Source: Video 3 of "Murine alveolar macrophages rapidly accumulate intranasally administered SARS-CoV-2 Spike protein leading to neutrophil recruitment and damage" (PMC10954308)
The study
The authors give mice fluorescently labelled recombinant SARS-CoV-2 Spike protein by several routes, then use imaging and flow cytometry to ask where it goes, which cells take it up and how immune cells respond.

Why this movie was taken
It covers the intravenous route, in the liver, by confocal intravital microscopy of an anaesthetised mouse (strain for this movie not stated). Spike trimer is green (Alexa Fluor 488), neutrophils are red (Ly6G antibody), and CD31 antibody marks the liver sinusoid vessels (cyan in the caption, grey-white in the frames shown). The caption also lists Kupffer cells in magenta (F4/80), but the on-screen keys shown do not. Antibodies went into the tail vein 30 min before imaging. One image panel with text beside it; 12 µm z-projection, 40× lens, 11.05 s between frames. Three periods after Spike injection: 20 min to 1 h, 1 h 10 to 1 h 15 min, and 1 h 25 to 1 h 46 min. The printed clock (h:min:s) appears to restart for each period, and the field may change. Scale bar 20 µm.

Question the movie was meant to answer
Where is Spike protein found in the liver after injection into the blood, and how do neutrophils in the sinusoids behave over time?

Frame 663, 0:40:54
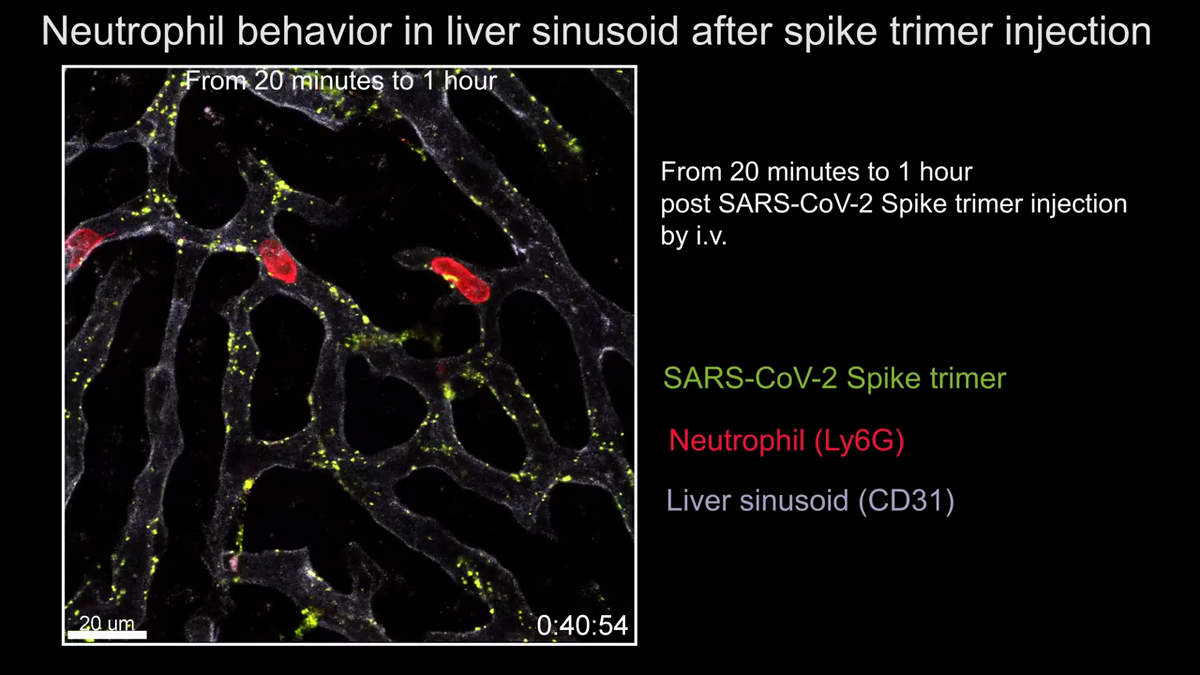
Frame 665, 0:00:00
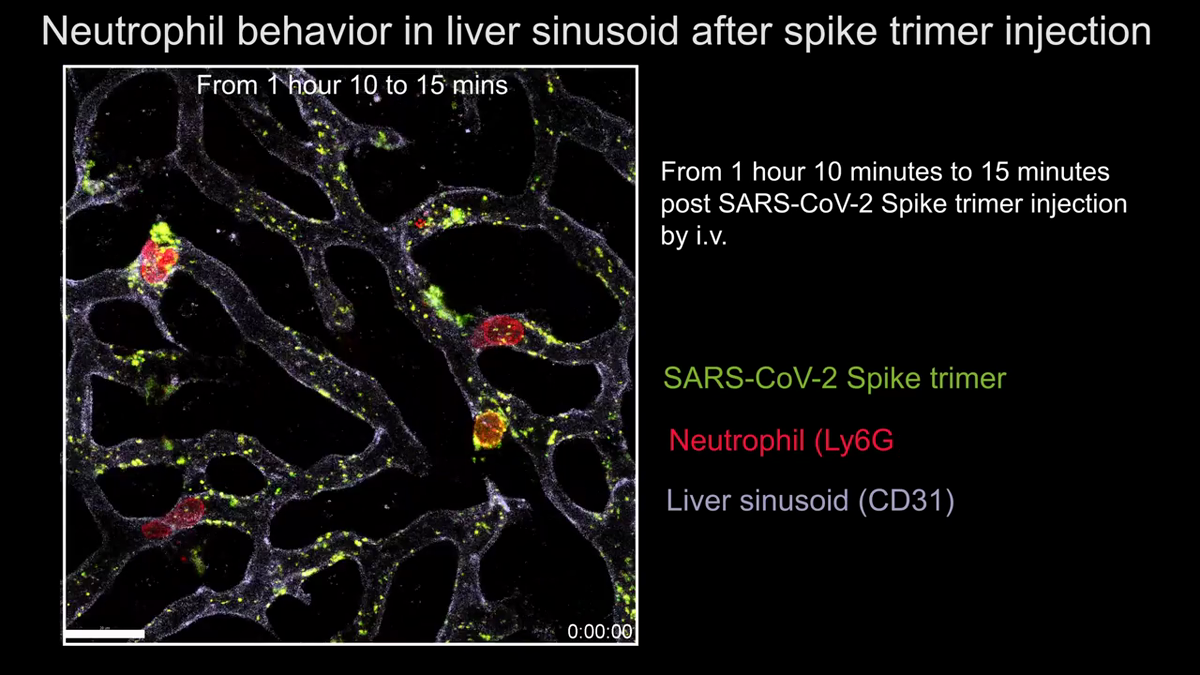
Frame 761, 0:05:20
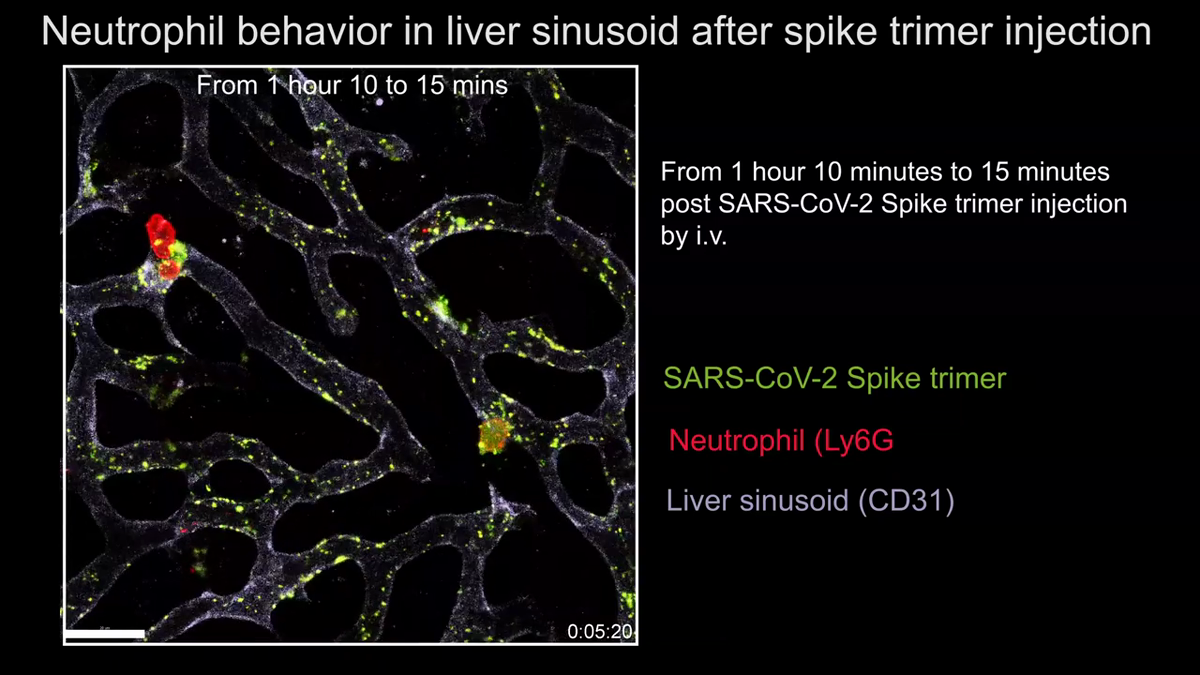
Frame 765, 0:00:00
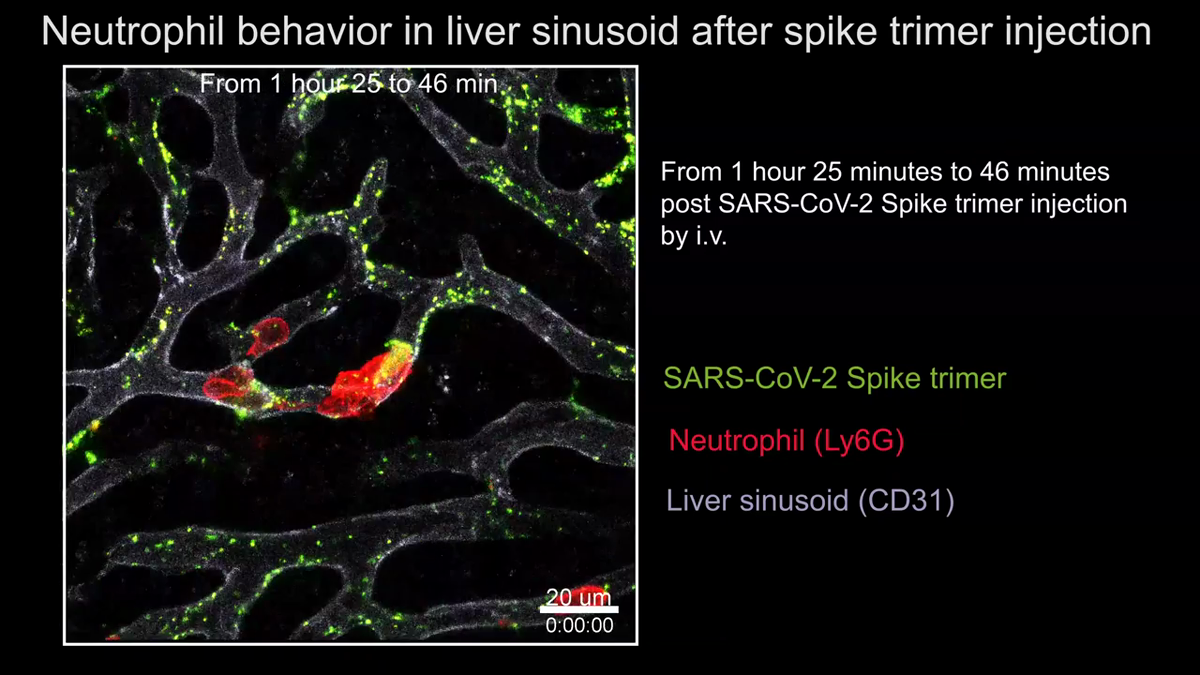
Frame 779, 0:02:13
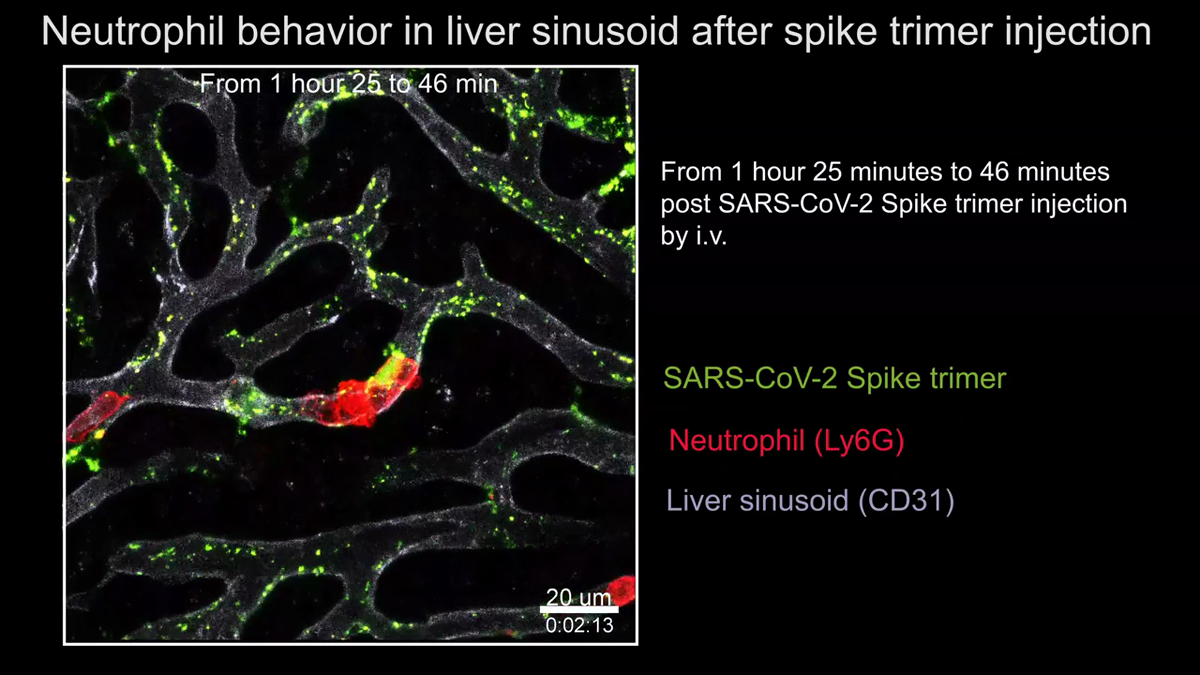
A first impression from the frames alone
A static cell-sized body gains Spike-channel signal while its Ly6G signal falls slightly and turns granular. Seen: the body hardly moves, is filled with signal in both channels and shifts toward the Spike channel over about five minutes (about 1.7-fold by the earlier note), while Spike elsewhere does not brighten. Inference: the opposite changes argue against a focus shift alone. The body could be a dying neutrophil becoming permeable or autofluorescent, a neutrophil being digested in a Spike-loaded macrophage, or a neutrophil internalising surface-bound Spike and shedding or internalising Ly6G. With little free Spike visible in the lumen, ordinary uptake from plasma is not the obvious source.

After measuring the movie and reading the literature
Spike ring around a stalled cell fills inward
In a living mouse liver, one stationary Ly6G-positive cell (1 cell in 1 movie) first seen ringed by labelled Spike became evenly filled with Spike-channel signal over five minutes and shrank slightly; this could be a dying or swallowed neutrophil, but the cause is untested, and autofluorescence or a change in depth cannot be ruled out.

What cannot be settled comes first. This is 1 cell in 1 movie, in compressed projected video, without F4/80, a death dye or a no-Spike liver. The tests that would name the cause cannot be run on the published file, and the one look-alike in period 3 does not repeat the change.

What is seen: in the second period a rounded, Ly6G-positive body about 10 µm across sits at the wall of a sinusoid while other neutrophils pass. It starts ringed by Spike-channel signal with a darker middle, and over 320 seconds the middle fills. Central green doubles (56 to 114, rho 0.98), nearly linearly, without green saturation in the core, while the body moves about one pixel relative to tissue. Elsewhere green falls: 12% over the field, and 7-13% in a Kupffer-like patch and another Spike-bearing neutrophil cluster. Of 1201 control discs, 3 brighten as much, all where that cluster rearranges.

The first description needs correcting. Summed green rises only 4% while the cell shrinks 10%; the rim-to-interior ratio falls from 1.9 to 1.06, but the rim itself does not dim, so label moving inward from the rim is not shown. The cell does not become granular: both channels become smoother. Central red is nearly flat and summed red falls 19%, against about 12% for the whole field, so much of that may be bleaching. Removing the red that Spike puncta display suggests a 78% Ly6G loss in the centre, but this depends on an assumed colour mixture.

What is inferred: smooth filling with loss of dark holes fits a cell that no longer excludes label, such as a dying neutrophil, perhaps inside a Spike-loaded phagocyte. A living cell taking up Spike should show vesicles. The paper's still at 3 h (Fig. 4 supplement 2A) has one evenly filled Ly6G/Spike body against F4/80-positive material. Against this stand the near-constant summed green, which leaves room for a change of shape or depth; the lack of an autofluorescence control; and a red-green shell offset of only half a pixel, too small to prove engulfment.

The passages read in the paper do not mention the event. Its biology is familiar: Spike on a dying neutrophil in lung, Kupffer cells engulfing antibody-bound B cells within minutes, neutrophils eliminated in the liver. What is left as new is a five-minute filling time course in a single cell, mechanism undetermined.

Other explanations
1. Projection or depth change: the cell rounds or sinks, or a Spike-coated face or a loaded macrophage moves over it (25%). For: summed green +4%, unchanged rim, shape squares off and shrinks, slow tissue drift; 3 of 1201 control discs rise as much where cells rearrange. Against: the fill is smooth while Spike elsewhere is mostly punctate, the change is steady, and most neighbours dim. Test needed: raw slices; cannot be run.
2. Rising autofluorescence of a dying cell in the 488 channel (20%). For: diffuse, hole-free signal; no no-Spike liver control was found; the paper marks autofluorescence in lung. Against: core red does not rise in parallel, though falling Ly6G could hide it; Spike-like puncta coat the cell at the start. Test needed: unlabelled-Spike animal; cannot be run.
3. Living neutrophil taking surface Spike and Ly6G inward (about 8%). For: Spike sits at the edge first. Against: uptake should give vesicles, but the signal becomes smoother, and the cell does not move.
4. Display, bleaching, drift or duplicated frames as the whole cause (about 2%). Tested: controls dim, no core green saturation, drift corrected and duplicates removed. Bleaching may still explain much of the red loss.

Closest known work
Nearest opened: PMC5048169, Kupffer cells engulfing antibody-bound B cells within minutes by intravital imaging in mouse liver; same place and time scale, different target cell, no labelled Spike.
PMC10954308 (opened, source): Spike bound to a dying neutrophil in lung slices, NETosis in vitro, and an unremarked filled body in a liver still.
PMC6868070 (opened): review stating that aged neutrophils can be eliminated in the liver, mostly by Kupffer cells.
PMC10511239 (abstract only): neutrophils burrowing into apoptotic hepatocytes; opposite direction.
PMC10897202 (abstract only): NET release in liver sinusoids.
LEFT AS NEW: only the time course, in 1 cell, of a Spike-ringed Ly6G-positive body becoming evenly filled in about five minutes. Title/abstract searches found nothing close, which is weak evidence of absence.

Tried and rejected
First radial measurement (body part of) used wrong tracking columns and returned zeros; redone in a check. A search for other filled bodies found only the period-3 body (and Kupffer-like Spike patches in period 1, judged from position only). Period-3 body: red/green falls from 1.20 to 0.78 by frame 855, then returns to 0.89 by frame 905, with neutrophils moving over it; a look-alike, not a repeat. Granular red rejected. Transfer of label from rim to interior rejected as unshown: the mask-based rim is unchanged. Nested shells not accepted as proof of engulfment: direct peak offset 0.5 px, although the channels register to within 0.1 px on 55 puncta. Red-green correlation inside the body falls 0.82 to 0.46; not interpreted, as contrast also falls. Supplement searched, nothing.

